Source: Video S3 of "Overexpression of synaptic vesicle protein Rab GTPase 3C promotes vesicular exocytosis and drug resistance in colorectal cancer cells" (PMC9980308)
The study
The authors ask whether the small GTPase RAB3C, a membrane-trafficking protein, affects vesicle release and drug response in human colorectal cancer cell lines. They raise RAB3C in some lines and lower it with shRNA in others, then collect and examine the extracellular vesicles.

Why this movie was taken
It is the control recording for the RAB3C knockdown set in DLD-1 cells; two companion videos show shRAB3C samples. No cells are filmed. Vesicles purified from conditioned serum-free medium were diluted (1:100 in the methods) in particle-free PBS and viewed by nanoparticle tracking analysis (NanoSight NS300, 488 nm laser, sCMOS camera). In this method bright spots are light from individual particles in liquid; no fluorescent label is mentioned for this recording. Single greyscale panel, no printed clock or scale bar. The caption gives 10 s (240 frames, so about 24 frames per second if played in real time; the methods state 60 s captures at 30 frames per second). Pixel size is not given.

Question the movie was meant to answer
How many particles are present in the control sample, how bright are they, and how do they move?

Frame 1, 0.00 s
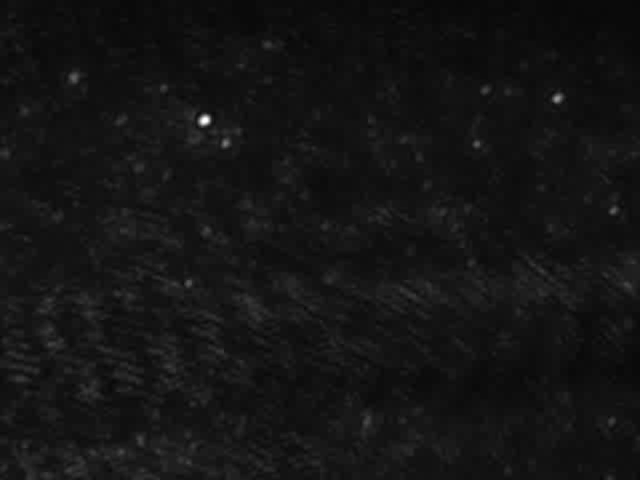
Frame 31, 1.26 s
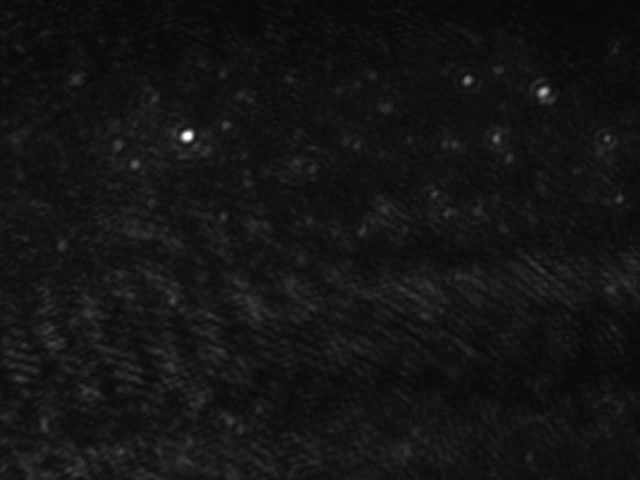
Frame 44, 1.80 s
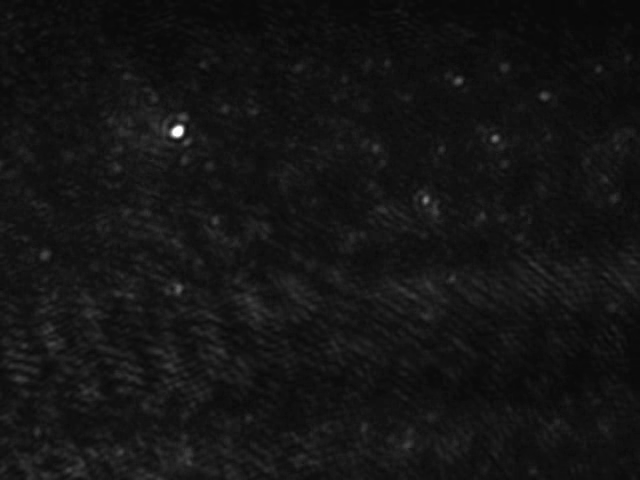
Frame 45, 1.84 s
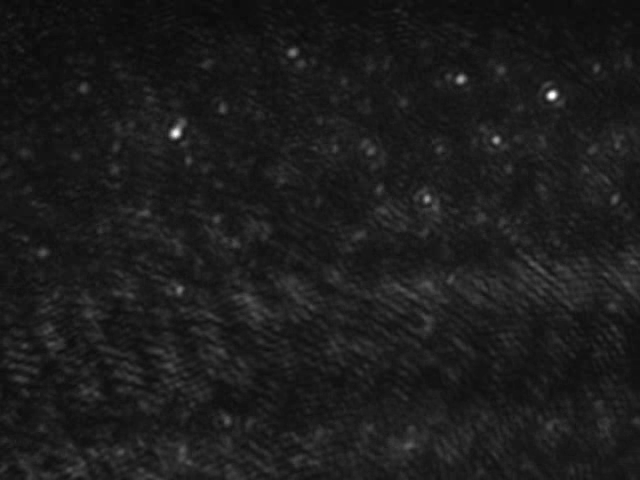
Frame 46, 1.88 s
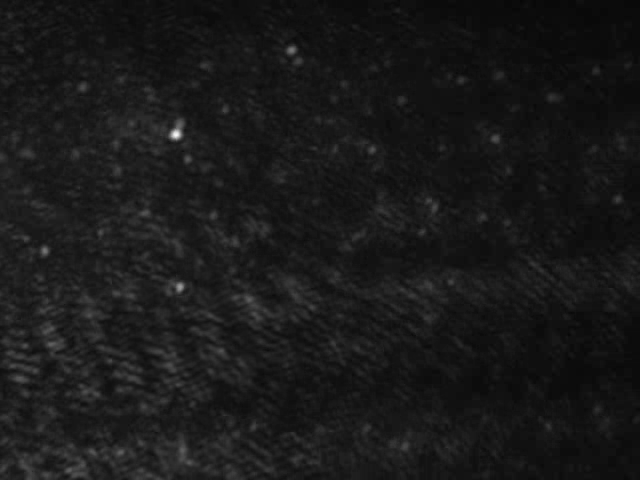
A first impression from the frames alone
A slow body flares and fades several-fold while staying almost in place. Frames: over 10 s the body creeps only a short way up and left. It switches repeatedly between a faint, flattened or tilted smear and the brightest ringed spot in view (e.g. 1.84, 1.92, 2.64, 2.97, 4.27 and 6.28 s), often within one frame interval, while nearby haze and neighbours stay much steadier. Known: a small round vesicle should scatter steadily and diffuse fast, whereas an irregular body larger than the wavelength scatters very differently as it turns. Inference: probably a large non-spherical clump of vesicles or protein, or an elongated vesicle. If such bodies are common, they bias both brightness and tracked size. Astigmatism with defocus could also turn the image, and local speckle could mimic the flashes.

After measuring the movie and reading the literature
A slow particle flickers, probably as it tumbles
In a film of vesicles drifting in liquid, one large, slow particle brightens and dims several-fold from frame to frame while close neighbours stay steady, probably because it is an irregular clump that scatters different amounts of laser light as it tumbles.

What is untested comes first. No bead control exists, exposure and pixel size are unknown, no other particle crossed the same place for long enough to compare, and nothing shows this particle's shape. Tumbling is therefore an inference.

What is seen is solid. One particle at upper right, followed for 239 of 240 frames, varies 13-fold in brightness (p5 to p95) after gain correction and changes at least threefold in 52 of 238 frame steps; two bright neighbours do so in 0 of 125 and 0 of 118. It is not unique: 9 of 40 tracks in this movie, and 13 of 101 in all five, flicker fast.

The first reader missed a brightening of the whole image, up to 1.7-fold. Three of six quoted flashes fall inside it; they survive correction but shrink. The slow creep is no more than diffusion, and the spot's ellipticity resembles that of neighbours.

The strongest rival was a fixed pattern of laser light. If that were the cause, the particle should regain its brightness on returning to a place. The correlation is 0.02 over 100 return pairs, where simulated fixed patterns sampled along the same track give 0.41-0.76. Focus changes act slowly, as neighbours show; this particle forgets its brightness in about one frame.

Tumbling remains the best account. Its diffusion is the slowest of 40 tracks. Assuming a 100 um field, it is roughly 0.6-0.8 um wide and turns in about one frame. A simulated clump of that size brackets the measured CV, step spread and memory, while a vesicle-sized clump turns too fast to flicker and a simple doublet varies too little.

The counts limit any wider claim. Among slow tracks, 10 of 14 do not flicker fast, and 6 of 13 fast flickerers are not slow. Within this movie slower particles flicker more (rho -0.42, p=0.007), with ranks pooled across movies only -0.27, and S5 shows the opposite on 8 tracks. Fast flickerers occur in S1 and S4 but not S2 or S5; I draw no link to RAB3C.

The paper's text has no relevant passage, Figs 1-2 contain no NTA, and Figs S5-S6 could not be opened. Rotation-driven single-particle flicker is known for nanorods, and scatter NTA is known not to separate clumps from large vesicles.

Commitment: irregular large scatterer tumbling, about 68%, for this particle only; whether it is vesicular is unknown. Real, physically ordinary, of modest interest. Two practical points remain: single-frame brightness of such bodies is unreliable, and this control movie contains a global brightness change not mentioned in the passages I read.

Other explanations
1. Static speckle or fringes: now tested with a positive control. Revisit correlation 0.02 against 0.41-0.76 simulated; step-size rho 0.01 (unsaturated frames -0.06, p=0.37, n=207) against 0.13-0.33 simulated. The model is two-dimensional; fine structure in depth, or a time-varying speckle field, is not excluded, although two neighbours that move further stay steady. Two tracks at x about 450-463 and similar height flicker moderately (0.40-0.46) and one at (482,62) does not (0.14). About 8%.
2. Two or more particles loosely associated or overlapping, with light interfering: an additional spot touches the body near frames 186-191; a bound pair would belong to the favoured class. About 8%.
3. Axial motion or defocus: neighbours vary slowly (lag-1 about 0.86), the body does not; it may add the slow part. About 5%.
4. Global brightness change: real, but explains only part of 3 of the 6 quoted flashes; CV 0.79 outside it. About 2% as cause.
5. Compression, splice or conversion: no duplicate frames; no position jump at frame 45 in other tracks (median step 2.08 px). About 2%.
Remaining about 7%: unlisted.

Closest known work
NEAREST OPENED: PMC10339794: single freely diffusing gold nanorods show fast scattered-intensity fluctuations caused by tumbling, and rotational diffusion is read from the autocorrelation. Same: single-particle brightness fluctuation from rotation. Differs: 52 x 15 nm plasmonic rods, polarised confocal detection, microseconds. LEFT AS NEW: only one example, in label-free vesicle NTA at video rate, of a particle whose flicker fits rotation at the size its diffusion suggests.
PMC10912601 (opened): shape from scattered-intensity fluctuations; not NTA of vesicles.
PMC3760643 (opened): 'NTA cannot distinguish EV aggregates from large EVs'; no flicker or rotation hits.
PMC11477862 (opened): scatter NTA cannot separate EVs from aggregates or precipitates.
PMC8875573 (opened): NS300 missed decreased EV secretion after RAB27A knockdown in colorectal cells; context only.
PMC3760651 (opened): EV NTA and cryo-EM; no flicker.
Abstract only: PMC8076158, PMC13084620, PMC6600421.

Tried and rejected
Tracking without removing static background counted fringes as particles; replaced. An apparent 8 px jump at frame 45 in an early track was not seen in other tracks. Ellipse as orientation read-out: no clear difference. Raw pooled rho -0.56: falls to -0.27 with within-movie ranks. The wider claim that flicker marks slow, large bodies in general: dropped on the counts in a check. Particles crossing the same place: none available. Knockdown versus control: tracks too few, imaging unequal.

